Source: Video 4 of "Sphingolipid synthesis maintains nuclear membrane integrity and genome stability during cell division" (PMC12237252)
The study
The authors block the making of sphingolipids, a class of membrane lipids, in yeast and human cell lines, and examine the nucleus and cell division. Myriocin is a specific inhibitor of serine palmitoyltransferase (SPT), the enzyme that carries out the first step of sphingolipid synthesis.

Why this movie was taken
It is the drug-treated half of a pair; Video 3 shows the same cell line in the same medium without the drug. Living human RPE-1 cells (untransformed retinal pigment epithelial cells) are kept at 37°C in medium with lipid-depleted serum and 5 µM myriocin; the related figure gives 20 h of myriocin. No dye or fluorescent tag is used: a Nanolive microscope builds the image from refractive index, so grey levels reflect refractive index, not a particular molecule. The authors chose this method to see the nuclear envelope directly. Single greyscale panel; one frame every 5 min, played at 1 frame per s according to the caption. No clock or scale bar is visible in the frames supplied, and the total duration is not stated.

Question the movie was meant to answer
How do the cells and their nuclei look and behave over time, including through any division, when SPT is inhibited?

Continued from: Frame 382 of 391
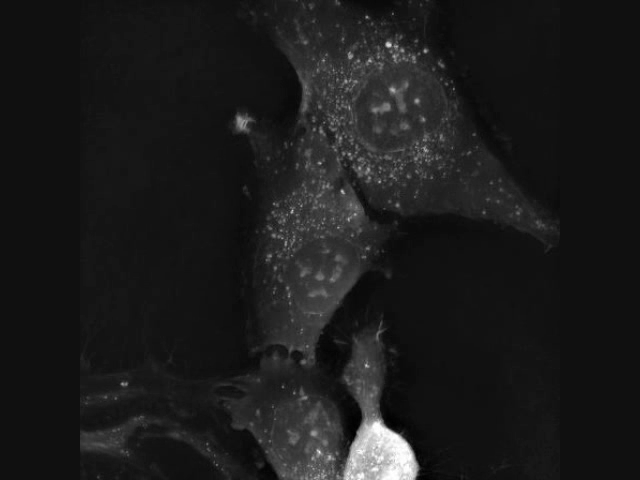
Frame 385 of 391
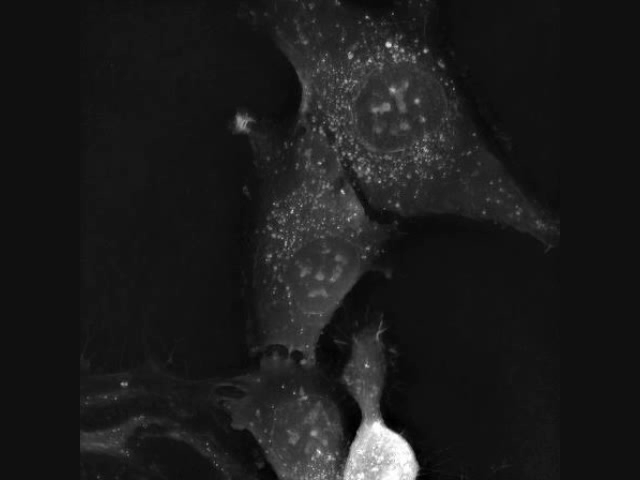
The cells take no visible new step here. The second cell's rounded body, thick neck and swollen bulb are unchanged, as are the finger-like contacts between the sisters, and even the fine granules in the interphase neighbour keep their arrangement. Live organelles would normally shift within 5 minutes, so this is almost certainly the same recorded time point held on screen. It cannot show whether the second cell is arrested in mitosis, nor whether its bulb is filling or respreading.

The upper daughter's nuclear envelope stays broadly oval rather than fully smooth. Its rim is clear around the upper part but faint toward the sister, where it narrows and ends in a short, flat segment. Recovery from the earlier distortion is therefore substantial but perhaps incomplete, and a myriocin effect on envelope shape remains neither shown nor excluded.

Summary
These RPE-1 cells divide while myriocin blocks SPT, the first step of sphingolipid synthesis. The file holds 40 distinct images, so at 5 minutes each the movie spans about 195 minutes. By about 20 minutes (frame 32) the central cell is in prophase: chromatin condenses, nucleoli disperse and adhesions retract. Its chromosomes gather at the equator at about 30 minutes (frame 52), probably as spindle microtubules capture them. They separate at about 45 minutes (frame 82), and the furrow leaves two daughters on a thin bridge by about 55 minutes (frame 102). The daughters then respread, probably through actin assembly and new adhesions, the upper one first. Nuclei with rims and nucleoli are readable by about 120 minutes (frame 232). Both daughter envelopes then become notched: the upper one scallops from about frame 250 and is most deeply lobed near frame 302, the lower one is notched at about frames 272–311. Both later relax toward oval outlines. A second cell rounds late, probably entering mitosis. The interphase neighbour's envelope stays oval throughout.

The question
Under myriocin, one cell enters mitosis, separates its chromosomes and furrows at an ordinary pace. Thread-like prophase to a deep furrow takes about 30 minutes (frames 32–92), much as in the one division in untreated Video 3, and rounding to division takes about 30 minutes in untreated RPE-1 cells elsewhere (PMC4946878). Both daughters rebuild nuclei (frames 192–232), but neither keeps a smooth outline through early G1. In Video 3, one daughter's nucleus is smoothly oval about 125–155 minutes after anaphase, but the rims are hard to read earlier. In the H2B movies, one of two myriocin daughters is cleft and knobbly after division while its sister is smooth; the untreated daughters are mostly smooth, though one later forms a blunt bulge. A myriocin effect on the nucleus after mitosis is therefore suggested, not shown. Abscission, envelope sealing and the second cell's outcome are not shown.

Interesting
First, both daughter envelopes deform and recover over overlapping periods, while the undivided neighbour's does not. Membrane or lamina supply may limit a growing early-G1 nucleus when sphingolipids are low, or pressure from the second cell's arm may fold it. Confidence is high for the shape change, low for the cause. Test: image lamin B1 and an envelope marker through early G1 with and without myriocin, in isolated and crowded cells, with sphingolipid rescue.

Second, the mitotic cell stays tapered and tethered through metaphase (frames 52–72). The untreated cell in Video 3 is also angular and tethered before it rounds, so retraction fibres, rather than sphingolipid loss, may be enough. Confidence is moderate, from one cell each. Test: measure rounding and cortical stiffness in many treated and untreated cells.

Third, the upper daughter respreads earlier than its sister (frames 102–192). In Video 3 one daughter also respreads first, so this is probably not a drug effect; retained attachments or neighbour contact may guide it. Test: cut the tether at telophase, or divide cells on micropatterns, and compare spreading times.

